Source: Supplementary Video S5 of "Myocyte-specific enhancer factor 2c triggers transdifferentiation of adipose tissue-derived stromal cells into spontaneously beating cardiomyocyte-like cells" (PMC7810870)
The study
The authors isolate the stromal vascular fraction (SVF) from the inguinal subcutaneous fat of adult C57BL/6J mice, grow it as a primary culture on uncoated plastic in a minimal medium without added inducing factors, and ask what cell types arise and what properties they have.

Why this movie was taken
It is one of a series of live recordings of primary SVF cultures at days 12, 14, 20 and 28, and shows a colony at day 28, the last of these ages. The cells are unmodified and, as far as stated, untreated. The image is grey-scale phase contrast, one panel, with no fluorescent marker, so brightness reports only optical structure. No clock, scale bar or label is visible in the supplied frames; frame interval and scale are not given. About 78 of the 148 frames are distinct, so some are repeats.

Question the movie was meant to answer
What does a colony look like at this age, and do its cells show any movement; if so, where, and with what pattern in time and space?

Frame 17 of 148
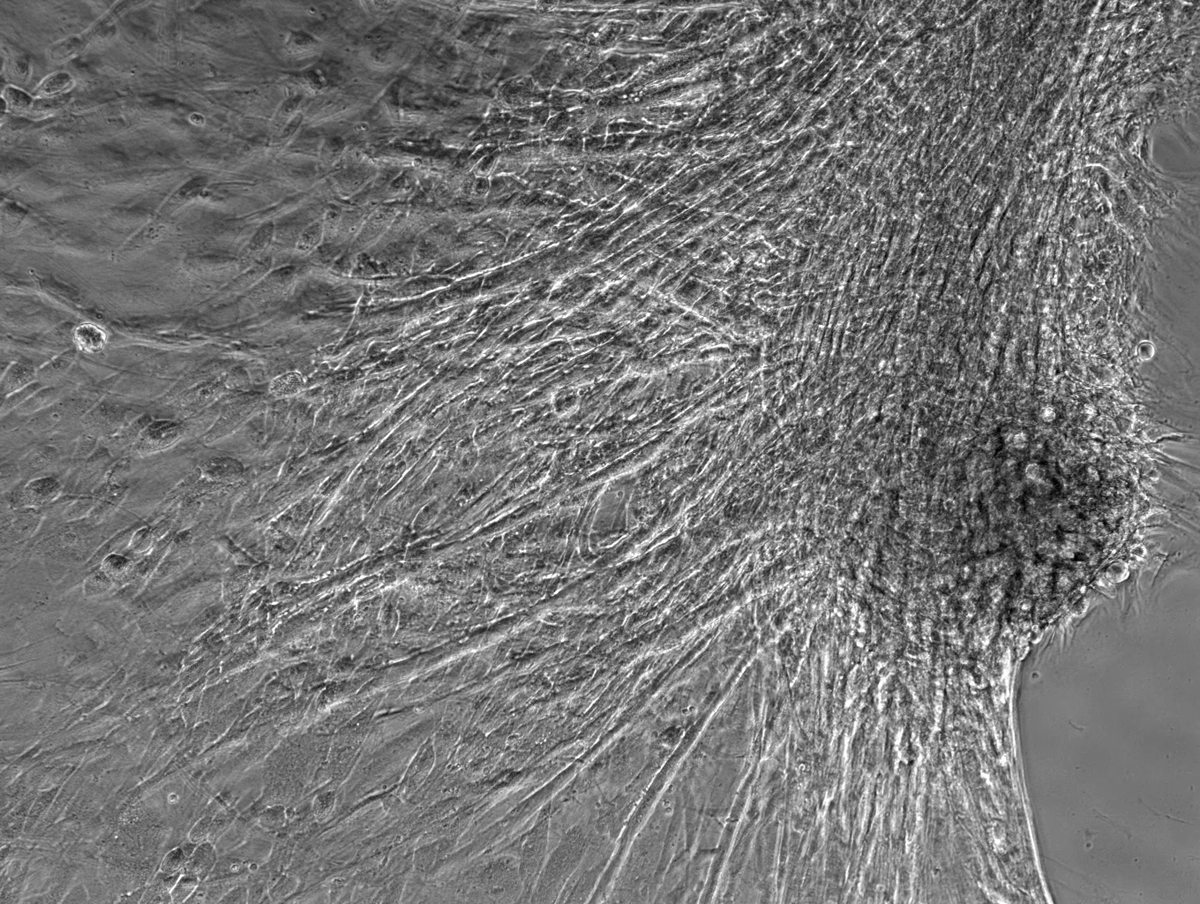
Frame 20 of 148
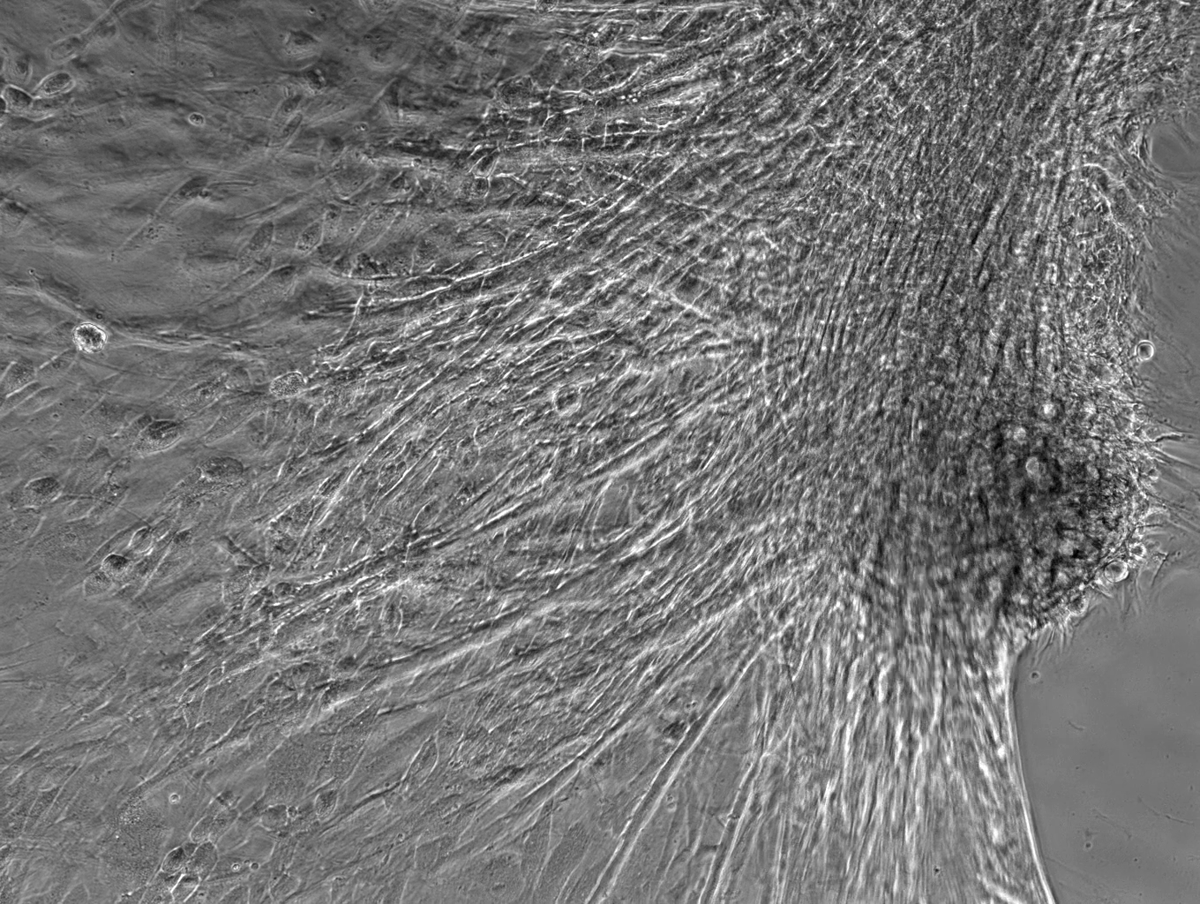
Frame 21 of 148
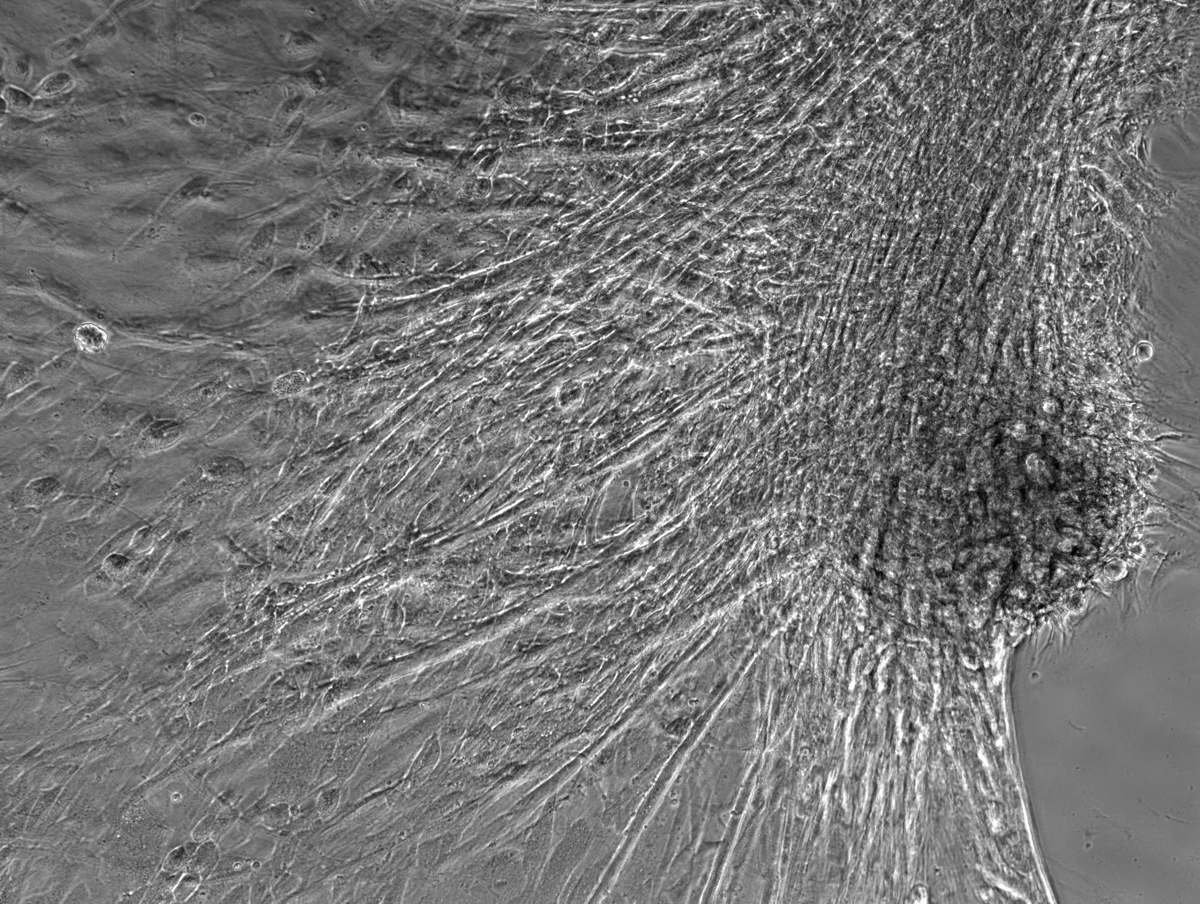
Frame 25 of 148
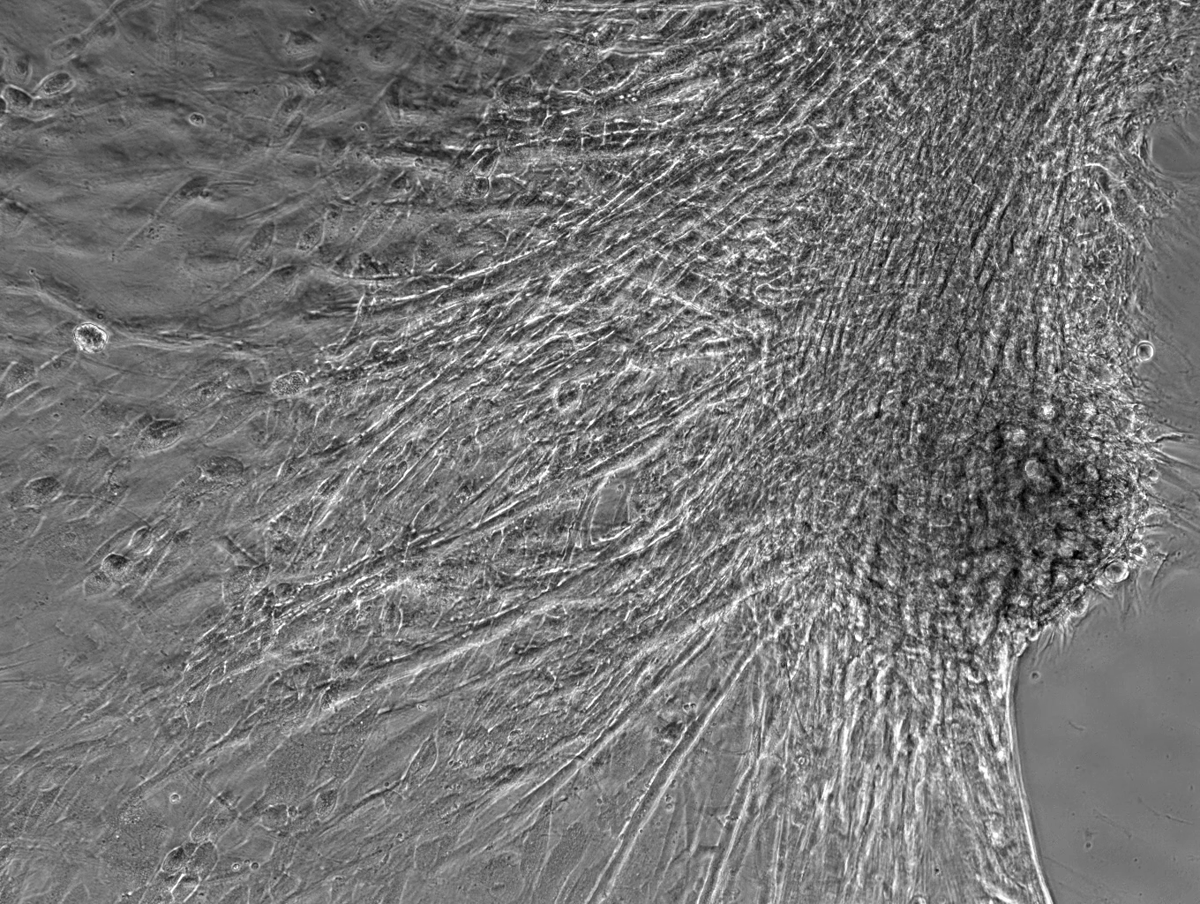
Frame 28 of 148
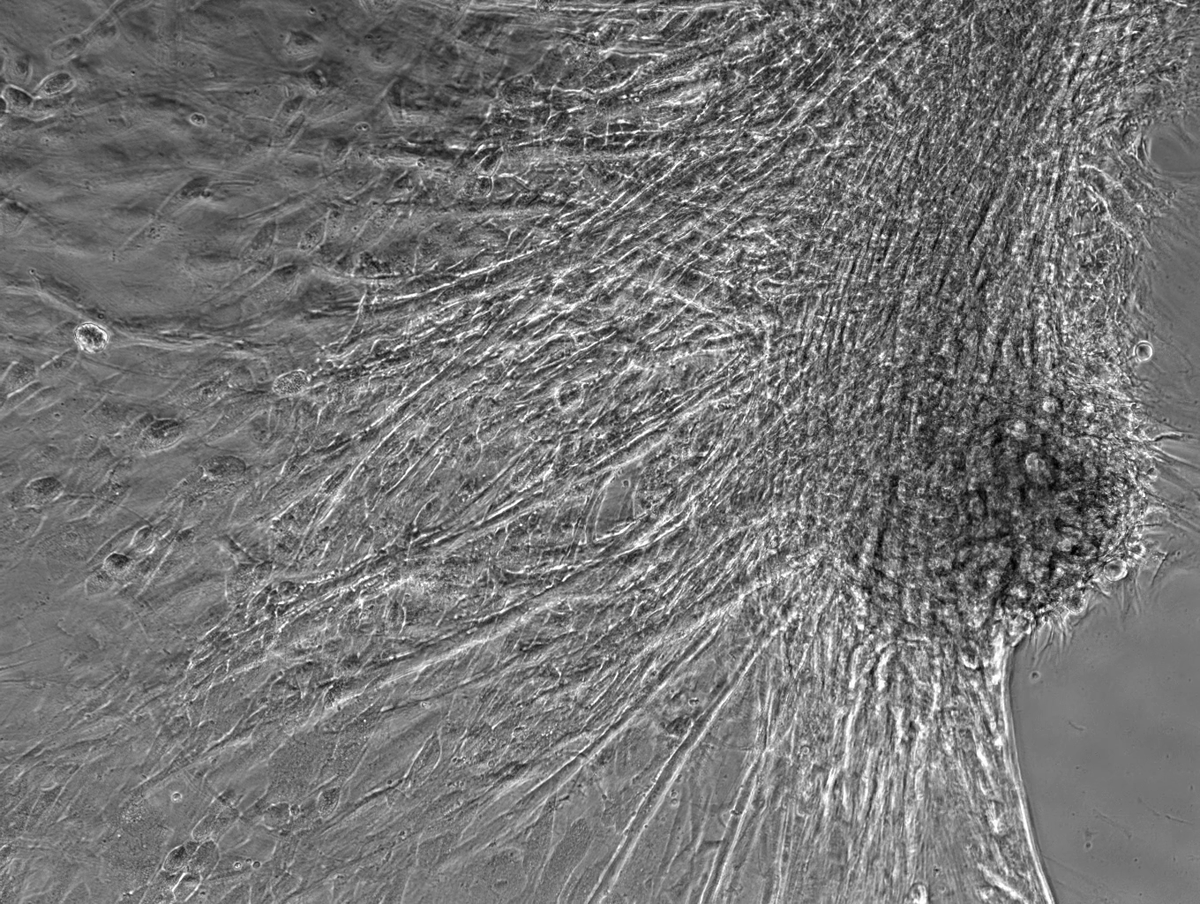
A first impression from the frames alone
The side fan joins a mound beat only when it has rested about 12 frames or more, and then follows it by about one frame. Seen, from approximate onsets: the side fan shortens near frames 15, 28, 43, 68 and 80, and the mound near 20, 27, 38, 51 and 67. Mound beats that come about 5, 10 and 8 frames after the last side-fan shortening (20, 38, 51) are not joined. Those that come about 12 and 24 frames after it (27, 67) are joined, with the fan about one frame behind. Conversely, a lone side-fan contraction is not followed at once by the mound, which fires 5 and 8 frames later. Inference: activation may pass from mound to fan, electrically or by stretch, but fail while the fan is refractory, with weak or no passage the other way. This could unify the apparently erratic pairing. With five mound beats, chance overlap of two independent oscillators remains a real alternative.

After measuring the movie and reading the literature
Two independently beating parts, no firm joining rule
In one fat-derived colony of heart-like cells, a side strand and the main mound contract on different schedules and sometimes together; the proposed rule that the strand joins only after enough rest fits 11 of 13 mound beats at best, and chance alone gives a similar pattern.

The tests that could settle how the two parts are linked (pacing, gap-junction block, a long timestamped record) cannot be run on this file, and those that could be run mostly went against the proposed rule.

What is seen is this. In one day-28 colony grown from fat stroma, the dark mound and a diagonal strand in the left fan contract as separate units. The fan shortens alone at 4 of its 9 onsets, with the mound fully relaxed, and 8 of 13 mound beats are not joined. During lone mound beats the fan strand is slightly stretched, so its shortening is active.

The first reader proposed that the mound passes its beat to the fan, one frame later, only if the fan has rested about 12 frames. To frame 81 this fits 5 of 5 mound beats, and every listed onset is confirmed. The file runs to 148. Mound 84 fits. At 90-91 they beat together but the fan leads. At 106 and 110 the fan had rested 16 and at least 20 frames and only stretched. At 124 both start together after a nominal 9. Only 2 of 5 joint beats have the fan one frame behind. A kymograph made without optical flow agrees.

The clock is imperfect: a full relaxation passes in one step at 107-108. In favour of the rule, with skipped frames restored by eye and frames 106-120 left out, 9 of 9 beats fit; 1.5% of shuffled trains with equally many joins do so, 15% of all shuffled trains. That choice was made after seeing the data. Over the whole file rest predicts joining no better than in shuffled trains (AUC 0.825 against 0.79, P=0.39). The reason is simple: a joined beat contains a fan onset, so its rest is a fan-to-fan interval and is never short. There is a slight excess of joint onsets, 5 of 9 against 2.4 expected (P about 0.045), but it fades to 0.08-0.19 with other tolerances or without one event beside a cut.

A second recording of the same colony at twice the magnification gives no support: 2 joins where 2.0 are expected, a mound beat after at least 17 quiet frames not joined, and one after 12 followed only at three frames.

The paper speaks of synchronised, electrically connected cells and shows five synchronous cells in one strand; the passages read mention no separate rhythms. Intermittent synchrony between beating units and refractory block between pacemakers are already known. Nearly independent pacemakers are most likely, weak coupling biased by recovery is possible, and a strict refractory rule is unlikely.

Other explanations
1. Weak two-way coupling in which recovery biases joining without fixing it: about 32%. For: the P=0.045 excess and the 9 of 9 corrected subset (P=0.015 conditional, 0.15 unconditional; chosen after the fact). Against: MOESM7 shows neither excess nor rule; 106 and 110. Not separable from independence with 13 beats. 
2. The first reader's strict rule, mound to fan after about 12 frames with one frame delay: about 5%. For: 5 of 5 to frame 81. Against: 106, 110, fan leading at 90/91, same frame at 124, mound 18 and 34 in MOESM7. It could survive only if the misses at 106 and 110 come from hidden cuts and MOESM7 had another state. 
3. Passive drag alone: about 1%. The fan shortens with the mound fully relaxed (14->17, 79->82, 137->139). 
4. Cuts create the misses: about 2% as the whole account. Frames are missing from 106 on and a cut just before 106 cannot be ruled out. At 107 the mound is already on its relaxing limb (component 2 at +16, between frames 40 and 41 of beat 38) with the strip stretched, so a fan response at lag 0-1 should show. The rests, more than the non-joining, are uncertain.

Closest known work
Nearest: PMC3123623 (opened). Cardiomyocytes joined through a fibroblast synchronise, later lose and regain synchrony, with longer conduction delay. Same: two beating units in intermittent synchrony. Differs: single cells on a chip. Left as new: only that such separate schedules are visible between two multicellular parts of one day-28 adipose SVF colony. 
PMC12900431 (opened): phase resetting and modulated parasystole with a refractory period in hiPSC cardiomyocyte spheroids and patients; the formal version of the proposed rule. Differs: optogenetic pacing and ECGs. 
PMC5290532 (opened): rat adipose SVF cells beat independently first, concurrently after fusion. Differs: early single cells. 
PMC8178324 (abstract only): synchrony in cardiomyocyte clusters.

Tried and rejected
Passive drag alone: rejected. Repeated frames: none exact; smallest mean frame-to-frame change 0.26 grey levels, so '78 distinct of 148' is not borne out in the decoded frames. Looping: no second diagonal in the frame-distance matrix. Missing frames: real; corrected by eye; 106 and 110 still fail. Twelve variants of tolerance, clock and exclusion: whole-file AUC never beats the null (P 0.35-0.53 over all null draws); one subset at two tolerances reaches 0.015 among draws with the same joins. Regular fan clock with two silent beats (period 12.1, residuals up to 2.4 frames): missing beats assigned by hand, not claimed. ICA of MOESM7 and MOESM4: guide only. Searches on block, multiple pacemakers and parasystole found no report of this rule. Not run because impossible here: pacing, gap-junction block, voltage or calcium in this colony, a timestamped longer record.

